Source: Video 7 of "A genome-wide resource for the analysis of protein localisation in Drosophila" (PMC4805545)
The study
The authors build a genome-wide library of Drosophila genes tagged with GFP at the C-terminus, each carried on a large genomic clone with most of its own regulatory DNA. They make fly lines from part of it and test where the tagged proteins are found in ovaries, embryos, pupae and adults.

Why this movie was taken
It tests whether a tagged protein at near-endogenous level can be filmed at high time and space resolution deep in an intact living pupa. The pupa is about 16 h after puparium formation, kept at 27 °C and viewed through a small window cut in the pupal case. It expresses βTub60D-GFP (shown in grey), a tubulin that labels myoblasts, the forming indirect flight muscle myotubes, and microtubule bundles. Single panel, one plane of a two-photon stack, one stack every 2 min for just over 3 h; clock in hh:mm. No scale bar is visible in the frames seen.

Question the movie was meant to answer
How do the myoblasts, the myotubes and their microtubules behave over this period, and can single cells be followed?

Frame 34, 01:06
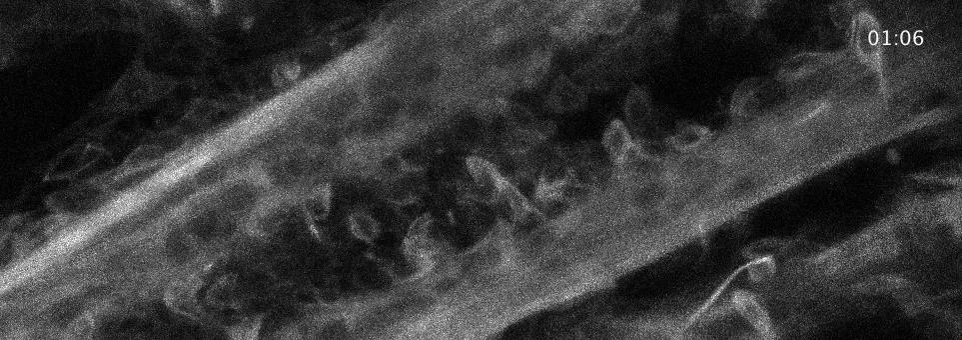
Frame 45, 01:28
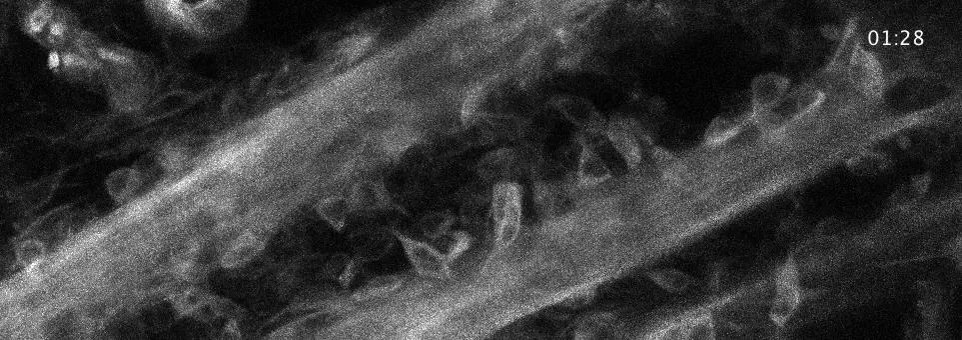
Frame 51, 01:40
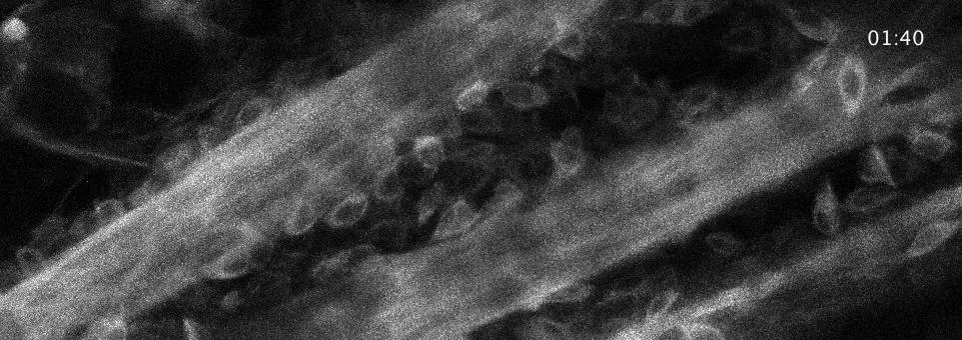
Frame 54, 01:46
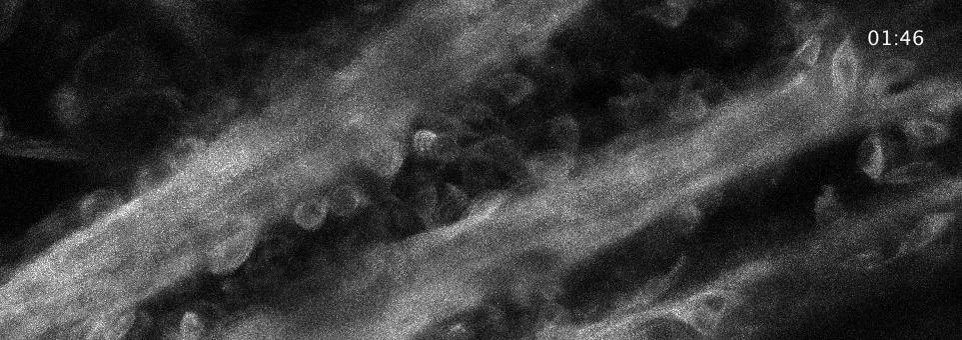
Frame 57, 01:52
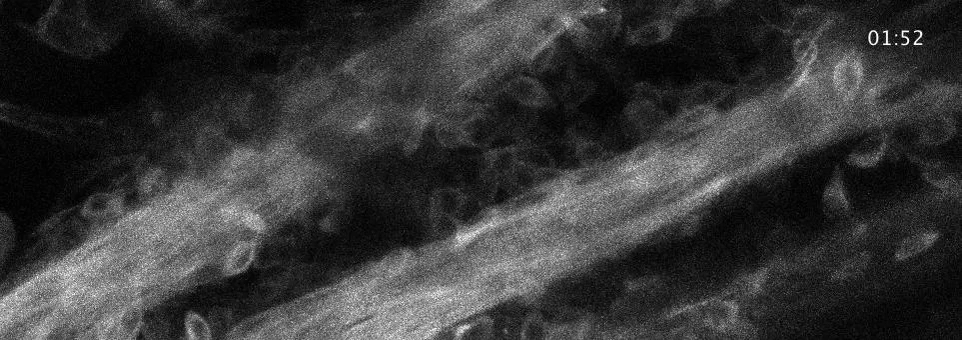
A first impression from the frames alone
A myoblast appears to change anchors through a two-footed stage, then draws its body down onto the new foot. Seen: at 01:06 the club-shaped cell has one thin tip slanting toward the myotube. At 01:10 it is Y-shaped, with the old tip still present and a second straight tubulin-rich stalk standing on the myotube. By 01:16 the body leans off the top of the stalk, by 01:22 body and stalk form one column, and by 01:38 only a short rimmed cone remains. Most of this occurs without a scene jump. Established: myoblasts adhere to the myotube before fusing. Inference: a microtubule-filled foot acts as a replaceable anchor, and the cell shortens along it over about half an hour. The stalk could instead be a protrusion from the myotube that captures the cell, which would make the myotube the active partner. The background does not predict an anchor switch or say which partner builds the stalk.

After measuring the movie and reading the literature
Two-footed muscle precursor: real shape, anchor swap unproven
In one living fly pupa, one muscle precursor cell really does look two-footed and later sits as a column on the growing muscle, but its foot was not clearly new and the single-colour images cannot show whether one cell or two made the column, so an exchange of anchors is not shown.

Flight muscles of the fly grow as loose myoblasts stick to a long myotube and merge with it. The first reader saw one myoblast exchange a slanting anchor for a straight stalk, then pull its body down. This is one event at one site in one pupa.

The tests that would settle it, a membrane label or the full stacks, cannot be run here. My own alternative, two stacked bodies, also failed its fairest test: with one identical statistic, 11 column frames and 9 measurements of neighbouring lone or edge cells overlap.

The shapes are real. At 01:08-01:10 the cell is Y-shaped, with one limb to the side and one down to the myotube. The side limb thins to a thread, the body comes to sit above the stalk, a column forms and a small cone remains at 01:38. Visible area above the myotube falls by about a third between frames 41 and 50. Local correlation of 0.86-0.96 in frames 31-48 rules out splicing, but steps at 48-49 and 50-51 confound the end and hide the fate.

A switch to a new anchor is not established. A downward end is already visible at 01:00-01:04. A bright tubulin-rich rod stood at the same place at 00:32-00:52 with other cell bodies beside it. The myotube beneath was brighter than its flanks in 27 of 27 frames (17-43), first of 87 sampled positions, though I picked the place after seeing the stalk.

Whether the column is one body or two is open. Hand-placed patches show a bright band between two darker compartments in 5 of 5 frames, but clear three-peak profiles occur in only 2 of 11, and a gap and a seam seen by eye failed. I put two bodies at 35%, one cell with two contacts at 30%, a myotube pedestal at 20%, mixed depths at 15%. No pulling force or microtubule role is tested.

Video 5 offers a loose analogue: a membrane-rich patch on the myotube edge in 21 of 21 frames, often with an elongated cell attached. Video 6 is too coarse.

The paper's passages say only that single myoblasts can be followed during fusion; Figure 8-figure supplement 1 shows this site at 00:48, 01:08 and 01:28 without comment. The nearest paper opened, a review, describes template-muscle filopodia contacting myoblasts, then flattening. The likely nearest primary paper could not be opened. This is best scored as a modest single case of known pre-fusion contact behaviour.

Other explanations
(a) One myoblast with two contacts that loses the side contact and settles on the other, about 30%. For: continuous limbs in f36 and fading of the side limb in f37-40; column profile not distinguishable from lone cells. Against a strict switch to a NEW anchor: downward end already seen at 01:00-01:04, bright rod at 00:32-00:52.
(b) Myotube protrusion or pedestal capturing the myoblast, about 20%. For: glow in the myotube below it from frame 17; a review states that template-muscle filopodia contact flight-muscle myoblasts. Against: the 20-30 px column (roughly 5-7 um) is far wider than a filopodium; no membrane label.
(c) Unrelated cells at different depths, or tilt, about 15%. For: position steps and the apparent separation in f38. Against: smooth change and local correlation 0.87-0.96 in f34-48. Probably contributes after f48.

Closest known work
Nearest opened: PMC8834112 (review, passages read). In flight muscle, filopodia from the template muscle contact myoblasts, which adhere through Duf/Sns and flatten before fusing. Same: contact by protrusion, then close apposition. Differs: no tubulin-rich stalk, two-footed stage or anchor swap in the passages read. What is left as possibly new: one example of a two-footed tubulin outline and of a bright spot that precedes it.
PMC4256407 (opened, passages): live embryo; myoblasts put changing actin protrusions into the myotube, foci lasting about 12 min on average and some over 30 min. Differs: embryo, actin; filament width judged inconsistent with microtubules.
PMC9917663 (opened, passages): review; microtubules needed for myoblast elongation and fusion. Differs: no anchor or stalk.
PMC1971230 (not opened; abstract opening only): EB3 is needed for myoblast elongation and fusion in culture.
NOT read: 'Surface apposition and multiple cell contacts promote myoblast fusion in Drosophila flight muscles', recalled by title only; a title search did not return it and a recalled id was not in the open collection. It is probably the nearest paper. 'Adhesion and fusion of muscle cells are promoted by filopodia' was also not found.

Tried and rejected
The matched column-versus-lone-cell test came out against my two-body reading, so its probability was lowered from 55% to 35%. Patch tests for a gap in f38 and a seam in f47 failed. Vertical kymographs were too affected by position steps to time the foot. Thresholded outlines merge with the myotube below about y 235, and frame 34 loses the body, so no shortening speed is given. Video 6 is too coarse. Other margin cells in f31-48 showed one bulb with a neck and several cones but no second clear two-footed cell, by eye. Literature searches did not return the recalled flight-muscle papers.

